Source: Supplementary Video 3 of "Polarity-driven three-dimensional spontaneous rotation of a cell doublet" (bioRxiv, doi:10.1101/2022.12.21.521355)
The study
The authors embed single MDCK II cells (dog kidney epithelial line) in a thin layer of Matrigel close to the coverslip, film the pairs of cells (doublets) that form, and study the shape, mechanics and movement of these pairs by live imaging, perturbation and theory.

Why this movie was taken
Most doublets in the study come from the division of one cell. Here the two cells carry different labels, so they are not sisters from one division. One expresses E-cadherin-GFP (green), the other E-cadherin-DsRed (magenta); E-cadherin is a cell-cell adhesion protein, and the two colours tell the cells apart. No drug or other perturbation is mentioned. Single panel; whether it is one optical plane or a projection is not stated. The printed clock runs from 00:00:00 to 10:00:00; 61 frames, so about 10 min apart. Scale bar 5 µm.

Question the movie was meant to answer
How do two cells that are not sisters behave together over time, in position, shape and the contact between them, and does the pair as a whole move?

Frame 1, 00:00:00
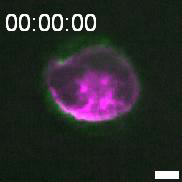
The system is a minimal epithelium: two MDCK cells embedded in Matrigel, a laminin-rich basement-membrane gel. E-cadherin on each cell binds E-cadherin on the other and couples, through catenins, to the contractile actomyosin cortex, so adhesion and cortical tension together set the contact's shape. Integrins grip the matrix, and protrusions can pull on it. In other work, MDCK doublets often rotate as a unit, which requires the two cells to coordinate their polarity. Sisters inherit a shared division history that might supply that coordination; this pair, whose E-cadherin carries different tags, tests whether cells that are not sisters can manage it too.

At the start, the E-cadherin-DsRed cell dominates, with a thin membrane outline about 19 µm across. Its E-cadherin is unevenly distributed: a strong crescent lines one side, and bright clumps lie inside, probably cadherin in secretory or endocytic compartments. The E-cadherin-GFP partner appears only as a weak haze around the rim, plus a small spot at a notch in the outline, so it probably lies largely above or below the focal plane. No clear interface between the cells is resolved; the crescent could be part of their contact or simply cadherin-rich cortex. Rotation cannot be judged from one frame.

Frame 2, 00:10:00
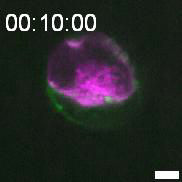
The two cells are changing position relative to each other within a nearly fixed overall outline, which fits the pair beginning to turn about an axis tilted to the viewing plane. The E-cadherin-DsRed cell has shifted about 3 µm to one side, and the E-cadherin-GFP cell now shows as a dim cap with a thin outer membrane on the side it vacated. One interval cannot exclude a focus change or the GFP cell sliding or spreading around its partner.

The interface is now resolved, so the earlier DsRed crescent was probably at or near the contact. It is curved, bulging into the GFP cell, and a spot carrying both labels marks it, probably cadherins engaged across the junction. The internal DsRed pool still lies toward this side, now less clumped. A DsRed patch sits at an indentation on the opposite, free surface; it may be the earlier notch, displaced, but its identity is uncertain.

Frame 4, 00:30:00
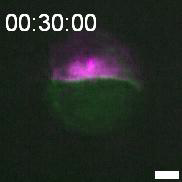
The pair keeps tilting within a fairly stable rounded outline, so the E-cadherin-GFP cell now fills about half of it or slightly more. The middle of their shared contact has moved about 5 µm toward the DsRed side at a steady pace, roughly 2.5–3 µm in each 10 min, but its orientation in the image has hardly turned. That fits rotation about an axis lying near the viewing plane; a focal drift remains possible, as outlines also blur and dim.

The contact went from a cup bulging into the GFP cell, lined by a strong band of both labels at 20 min, to a shallow S about 18 µm long. The continuous double line supports E-cadherin engaged along the whole junction, as expected if the non-sisters are well adhered. In other work, rotating doublets bend their interface this way when each cell's polarized cortex acts on it; here it could also be a different slice of a curved contact.

The internal DsRed pool stays against the contact, suggesting that the cell keeps its internal organization relative to its partner.

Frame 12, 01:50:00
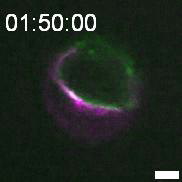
The non-sister pair has tumbled: the E-cadherin-DsRed cell passed out of the imaged plane, leaving only its GFP partner at 01:00–01:10, then emerged on the opposite side by 01:20. This return makes the earlier focal-drift explanation unlikely on its own. The cells exchanged sides in roughly an hour, within a rounded outline still about 20 µm wide and little displaced, so the pair mainly spins in place. Traction on the matrix, transmitted through the shared junction, probably drives this.

When the contact returned, it again carried both E-cadherin labels, and the DsRed pool again lay against it, fitting a pair that turned as a unit. By 01:30 the contact had also tilted about 25° in the image, so the rotation axis was probably oblique or had reoriented.

The contact now cups the GFP cell, bulging into DsRed, the reverse of its early curvature. Unequal or polarized cortical tension could bend it this way, as could a different slice through a curved interface.

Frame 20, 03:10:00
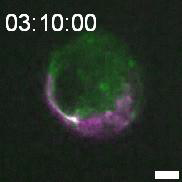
The non-sister pair keeps turning in place, now about an oblique axis, so in-plane turning and tumbling are mixed. The E-cadherin-DsRed cell first passed from one side to the opposite side by 02:20, wrapping around its GFP partner at 02:00, which suggests a tumble out of the plane. Its section then swung clockwise to the flank by 02:40. From 02:40 to 03:00 the contact tilted only about 30° further and slid about 5 µm into DsRed territory, and by 03:10 the DsRed cell had shrunk from about four-fifths of the section to one-third, with a rim emerging on its partner's far side. That loss of section shows that much of this apparent clockwise sweep is another tumble. The rounded outline stays about 20 µm across and scarcely moves, so rotation is not producing visible net migration.

The contact turned with the cells and kept both E-cadherin labels, although brightness varied along it, so adhesion persisted. Its main stretch was nearly straight at 02:40, but it cups the GFP cell by 02:50. A DsRed foot beneath the partner lengthened until it joined the rim on the far side by 03:10. It is therefore probably the edge of a DsRed cup coming into the plane, although a protrusion pulling on matrix remains possible.

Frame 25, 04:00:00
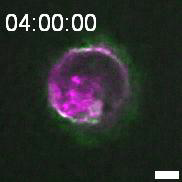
The non-sister pair completes that side exchange and tumbles on. The E-cadherin-DsRed cell is a rim on its partner's far side by 03:20. Its contact then advances into the GFP cell and tilts about 35–40° clockwise between 03:30 and 03:50, while the DsRed section grows from under one-third to about two-thirds of the outline. By 04:00 it nearly fills the outline, rimmed by both labels with only blurred E-cadherin-GFP around it. The plane probably now cuts the junction nearly face-on, with the GFP cell mostly above or below; the GFP cell cupping its partner could add to this. The pair still does not visibly travel.

The contact's deep cup flattened by 03:30, so its curvature is either dynamic or depends on the slice. A patch rich in both cadherins stayed near the DsRed pool as the contact turned, suggesting a persistent junctional domain, perhaps supplied by local trafficking. That pool lay at the trailing end of the clockwise tilt from 03:30 to 03:50, so it does not obviously mark the cell's front.

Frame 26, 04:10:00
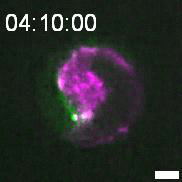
The non-sister pair continues its out-of-plane tumble, and the plane now cuts deeper into the E-cadherin-DsRed cell while its partner comes up on one side. E-cadherin-GFP, which ringed the DsRed cell as a blurred halo, is now mostly a dim cap on the left, and the opposite rim carries almost only DsRed, as expected for free surface facing matrix. This one-sidedness supports the earlier near face-on reading. The cells have nearly exchanged sides, since the GFP cell lay to the right at 03:50, although a focus shift could contribute.

Both cadherins still mark the left boundary, so adhesion persists. They concentrate in two bright spots about 2–3 µm apart near its lower end, one probably the patch followed earlier. These may be cadherin clusters at the contact margin: in sister doublets from the same study, contacts seen face-on often show E-cadherin as a bright ring around a poorer centre. The DsRed pool shifted about 3 µm but remains on the partner's side of a large dark region, perhaps the nucleus, suggesting the cell's internal polarity turns with the contact.

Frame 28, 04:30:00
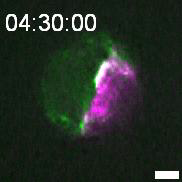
The non-sister pair continues its out-of-plane tumble, returning the E-cadherin-GFP cell to roughly half the section while its DsRed partner recedes. Their contact moved steadily, about 5 µm toward the DsRed side in 20 min, and between 04:20 and 04:30 it also tilted about 20° clockwise. The outline stays about 20 µm across with at most a small shift, so the motion remains mainly rotation in place.

The junction is again a line about 17 µm long. Both E-cadherins are strongest in an upper band about 5–6 µm long and a smaller lower patch, with weaker signal between. The two close spots seen at 04:10 are no longer separately resolved. This could reflect cadherin clustering near the contact's edge, though the band lies inside the upper end and viewing the junction edge-on would also brighten it.

The upper contact bulges into the GFP cell while the rest is straighter, possibly through local differences in cortical tension. The internal DsRed pool now lies elongated along the junction, again fitting polarity that turns with the contact.

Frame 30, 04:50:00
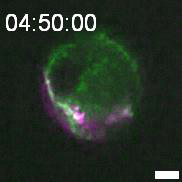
The non-sister pair exchanges sides again: the E-cadherin-DsRed cell leaves the imaged plane at the lower right while its rim returns on the left. The DsRed section shrank to a small lower-right wedge by 04:40. By 04:50 only a faint lower-right remnant is left, and a thin new crescent lines the lower left, while the E-cadherin-GFP cell fills most of the still roughly 20 µm outline. DsRed signal on both flanks at once fits a DsRed cell passing above or below its partner while partly cupping it, much as at 03:10; some clockwise turning about an oblique axis may add to this. Net travel remains negligible.

The new lower-left contact carries both cadherins, so adhesion persists through the turn. Its signal splits into strands around a bright DsRed-rich cluster that seems to intrude into the GFP section. This probably reflects a folded or steeply tilted junction; cadherin taken up by the partner is a more speculative alternative.

The GFP cell now shows a dark region, probably its nucleus, close to this contact.

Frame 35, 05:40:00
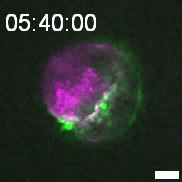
The non-sister pair keeps rotating in place, as the tumble carries the E-cadherin-DsRed cell back across the section while the contact tilts about 35° clockwise. The DsRed crescent lies along the left side by 05:00, when a spot carrying both labels opposite it probably marks the departing contact's margin. It grew to about two-fifths of the section by 05:20 and about half, with the brightest signal, by 05:40, while the outline stays about 20–22 µm wide. The same passage ran from 03:20 to 03:50, nearly two hours earlier, which favours sustained rotation.

Both cadherins line a sharp, continuous junction at 05:20–05:30; its wider, broken appearance at 05:40 probably reflects an obliquely cut contact rather than lost adhesion. The DsRed-rich cluster became a band along the junction by 05:10, then gave way to the DsRed cell's internal pool, favouring a tilted contact over uptake by the partner.

The contact's lower end hooks beneath the DsRed cell, where an E-cadherin-GFP foot brightens by 05:40. It could be a leading protrusion in the clockwise direction or the GFP cell's edge coming into the plane. Separate GFP spots beside the junction could be trafficking vesicles or cadherin clusters.

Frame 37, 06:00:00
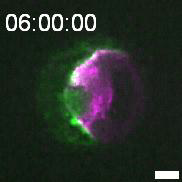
The non-sister pair tumbles out of the plane again, so the cells exchange sides: the E-cadherin-GFP cell, at the right and below at 05:40, is on the left by 06:00. At 05:50 the E-cadherin-DsRed cell nearly fills the section, edged by both cadherins, as when the plane cut the contact nearly face-on at 04:00. This exchange took only 20–30 min, like the one around 04:00, and follows it by about 1 h 50 min, so the pair seems to turn at a regular pace. The outline is still about 20–22 µm wide, with no clear net travel.

The GFP foot at the lower left persists as a bright spot beside the new contact. It was therefore probably the edge of the GFP cell coming into the plane, weakening the protrusion reading, though that edge may still lead the tumble.

Both cadherins re-form a contact bulging into the GFP cell, and the DsRed pool again faces it. A rounded pocket about 4–5 µm wide, now GFP-tinged, indents that pool: possibly a local GFP-cell bulge, or a DsRed-cell vacuole over out-of-focus GFP.

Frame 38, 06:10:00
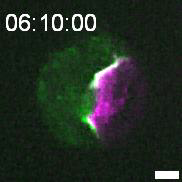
The non-sister pair keeps tumbling in place, with the E-cadherin-DsRed cell receding from the plane as its GFP partner grows to fill more than half the section. The upper contact moved about 5 µm toward the DsRed side, but the lower end only about 1–2 µm, so the junction also tilted roughly 15° clockwise. The axis is probably oblique again, with no clear net travel.

The pocket indenting the DsRed pool is now open to the GFP cell, and its outer border is gone. This favours a GFP-cell bulge over a DsRed vacuole, now flattened or cut at another level.

Both cadherins concentrate in an angular upper band about 7–8 µm long and a lower patch of about 3 µm, flanking a dimmer stretch where the pocket lay. The 04:30 contact had a similar pattern, so cadherin may cluster toward the contact's margin, although a tilted central junction would also look dim. The DsRed pool still lines the contact, as expected if polarity turns with it.

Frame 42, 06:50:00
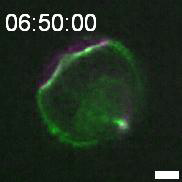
The non-sister pair tumbles through another side exchange, with the E-cadherin-DsRed cell leaving at the lower right while reappearing at the upper left. Its right-hand section shrinks steadily from 06:10 to 06:40 and is gone by 06:50, apart from a spot carrying both labels. A thin DsRed rim appears opposite by 06:40 and then thickens, within an outline still about 22 µm across.

At 06:40 the DsRed cell flanks its partner on both sides, so it probably wraps above or below the E-cadherin-GFP cell. This strengthens the cupping interpretation, although a focus shift could help expose both edges.

Both cadherins line the new contact for about 17 µm, whereas the free GFP cortex carries almost only its own label. Adhesion therefore persists through the turn. The remaining spot is probably a cadherin cluster at the departing contact's margin. The GFP cell's diffuse internal signal stays nearer the old contact than the new one in this section, so whether its organization turns with the junction is unclear.

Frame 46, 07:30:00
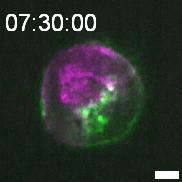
The non-sister pair continues the same tumble, bringing the E-cadherin-DsRed cell from a thin rim back to about two-thirds of the section as its partner recedes to the lower right. The contact moved about 10 µm toward the GFP side in 40 min with little change in orientation. It swept in the same direction as during the previous exchange, as expected for continued rotation rather than rocking. The outline remains about 21 µm wide, with no clear net travel.

Both cadherins form a sharp, nearly straight junction at 07:10; it bows into the DsRed cell by 07:20 and looks broken and kinked at 07:30. An obliquely cut contact is likelier than lost adhesion, because a faint GFP halo partly surrounds the DsRed cell.

The DsRed pool re-emerges against the contact. GFP clumps also line the partner's side, most clearly at 07:30, possibly trafficking cadherin. This tentatively suggests that both cells orient internally toward their junction, easing my earlier doubt about the GFP cell.

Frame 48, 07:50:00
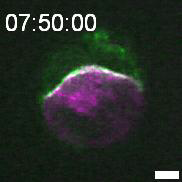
The non-sister pair completes another side exchange in about 20 min, with the E-cadherin-GFP cell leaving at the lower right and returning at the top. At 07:40 the E-cadherin-DsRed cell nearly fills the section, with a spot of both labels probably marking the departing contact's margin. By 07:50 the GFP cell forms a dim cap over it. This matches the direction of the previous exchange, favouring sustained rotation, and the pair's lower edge stays put.

The new junction carries both cadherins along about 20 µm, while the DsRed cell's free surface is faint, so adhesion persists. It domes into the GFP cell, perhaps through unequal cortical tension or from the slice through a curved contact.

The DsRed pool lies on the new contact's side of a dark, probably nuclear region. GFP clumps instead lie near the GFP cell's outer side, weakening my suggestion that its interior orients toward the junction. They reach about 2 µm beyond the earlier outline, possibly a protrusion into matrix.

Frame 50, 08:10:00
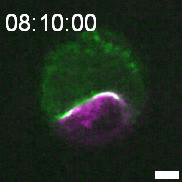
The non-sister pair carries its tumble forward, with the E-cadherin-DsRed cell receding toward the lower edge and its partner growing to roughly two-thirds of the section. The contact's crest moved about 5–6 µm into DsRed territory at a near-steady pace, in broadly the same direction as the previous exchanges, supporting persistent rotation. The outline remains about 21–23 µm across, without clear net travel.

The DsRed cell still bulges into its partner, but its dome has become an asymmetric peak with a straighter left flank. Both cadherins concentrate at the crest and left end, while the right flank has become faint and blurred by 08:10. An obliquely cut junction is likelier there than lost adhesion. The dark, probably nuclear region now lies beneath the crest, so a stiff nucleus might help shape the bulge, alongside cortical tension.

The DsRed pool is drawn out along the left flank, again near the contact. E-cadherin-GFP spots remain along the free border, with faint signal just beyond, leaving a small matrix-facing protrusion possible.

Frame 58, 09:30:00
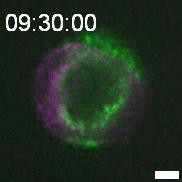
The non-sister pair makes another side exchange by about 08:40, then appears to slow, reorient or change depth. The E-cadherin-DsRed cell leaves at the bottom while already returning at the upper left by 08:30, as expected for rotation continuing in the same sense. Its section shifts to the left by 09:00 and grows until about 09:10, with its internal pool reappearing against the contact. It then stalls at little more than a third of the outline, and the left contact draws back about 1–2 µm by 09:30, so the DsRed cell does not sweep across the plane as it did last time. By 09:30 DsRed signal flanks the E-cadherin-GFP cell on both sides, stronger on the left.

The GFP cell's main profile is now rounded, about 14 µm wide, and partly bordered by both labels. The sharp contact of 09:00 has blurred, so the plane probably cuts a GFP bulge seated in a DsRed cup. This strengthens the wrapping interpretation; lost adhesion is less likely, though cell rounding or a focus shift could contribute.

Granular GFP persists at the upper right, a GFP cap shows at the lower edge from 09:00, and granules appear along the inner rim, possibly trafficking cadherin or contact-edge clusters. The outer patches may be GFP-cell margins lapping over its partner. The pair widens to about 23–24 µm but does not clearly migrate.

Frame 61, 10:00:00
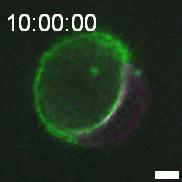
The non-sister pair completes another side exchange, but by a different route from the earlier ones. The E-cadherin-DsRed section on the left thins, shrinks to a bright spot and rim by 09:50, then vanishes, while the faint DsRed crescent already present opposite remains at the lower right. No contact sweeps across the GFP cell, and no DsRed-filled stage intervenes. The pair may have tilted back, or its axis or the imaged depth may have changed so that the plane passed through the mouth of a DsRed cup. The left-to-right switch comes about two hours after the DsRed-filled stage of 07:40, roughly when continued rotation would bring it, so a reversal is not established.

The E-cadherin-GFP profile widens from about 14 to 20 µm and joins the upper-right GFP patch, supporting the bulge-in-a-cup reading over cell rounding. The granular lower-right rim sharpens into a contact carrying both cadherins, so much of that granularity was probably junction cut obliquely. An isolated internal GFP spot may be a vesicle.

Over ten hours, the DsRed share of the section rose and fell about every 110 min, as for one turn in that time, or nearly 200° per hour. Doublets in the same study reach about 180° per hour. These non-sisters stayed adherent without clear net migration, so shared division history is not required for sustained, coordinated turning in this pair.

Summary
Two adherent MDCK cells in Matrigel form a minimal epithelium. E-cadherin joins their surfaces, while actomyosin contractility and traction on the matrix probably drive their movement; in the study's other doublets, focal adhesions and myosin clusters lie near the contact's edge and blebbistatin stops rotation. This non-sister pair rotated repeatedly within a rounded outline, mainly by tumbling through the imaged plane about an oblique, shifting axis. The E-cadherin-DsRed cell dominated the section at 00:00, in a drawn-out, irregular turn between 02:00 and 02:40, and again around 04:00–04:10, 05:50 and 07:40; its GFP partner dominated around 01:10, 03:20, 04:40–05:00, 06:50 and 08:40. From 03:20 to 08:40 the contact repeatedly swept in broadly the same direction, with one cycle about every 110 min, or nearly 200° per hour. After 09:10 the sweep stalled, and the cells changed sides by 10:00 by a different route, through tilting back, an altered axis or a change of depth. Whenever the contact was resolved it carried both cadherins, so adhesion apparently persisted. Its shape varied between nearly straight (07:10), S-shaped (00:30) and cupped in either direction. The section widened from about 19–20 to 24 µm, through growth, spreading or a changed slice. Neither cell visibly divided.

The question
The movie answers this partly, and clearly for relative position. The non-sisters stay together and repeatedly exchange sides; 03:10, 05:40, 07:30 and 10:00 show different arrangements, and the sequences 03:20–04:40, 05:00–06:40 and 06:50–08:40 show three successive turns best. The pace is close to the roughly 180° per hour reported for doublets in the same study, so shared division history was not required for coordinated rotation at about the usual speed here. One pair cannot show how common this is. The contact persists while its apparent curvature changes, although without depth information true deformation cannot be separated from slicing. The pair's centre stays within about 2 µm of its start throughout, so it spins with little net travel in the plane; movement in depth is unknown.

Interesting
First, the internal DsRed pool usually faces the contact (00:30, 05:30, 07:50), which could mean that secretory or recycling traffic is polarized toward the junction. In other MDCK doublets apical vesicles are delivered to the cell–cell contact [PMC11609601] and centrosomes move toward the future apical site during division [PMC13553070]; a pair made without a shared division would have to find that axis by contact alone. I am moderately sure of the association, but not of the compartment, and GFP clumps follow it inconsistently. Golgi, centrosome and recycling-endosome markers in 3D, with E-cadherin blocked, would test it.

Second, one cell appears to cup the other, but the direction reverses: E-cadherin-GFP bulges into DsRed at 03:10 and 10:00, whereas DsRed bulges into its partner at 07:50. Both cadherins also often concentrate in two bands flanking a dimmer stretch (04:30, 06:10), as expected if the contact is a cadherin-rich ring around a poorer centre, the pattern sister doublets in the same study often show face-on. Changing cortical tension could cause the reversal; I am fairly unsure, because slicing matters. Volumetric imaging with a myosin reporter and local laser ablation could separate these explanations.

Third, the pace is regular while the axis wanders: the sweep runs to the lower right after 03:20, toward the bottom edge by 08:10, and fails to cross the section after 09:10. The cells' polarities may realign intermittently, or the matrix may resist. I am confident about the regular pace and the axis changes, but whether the turn reversed after 09:10 is open. Tracking nuclei in 3D with Rac activity and bead-based matrix displacement would test whether protrusions reorient first.

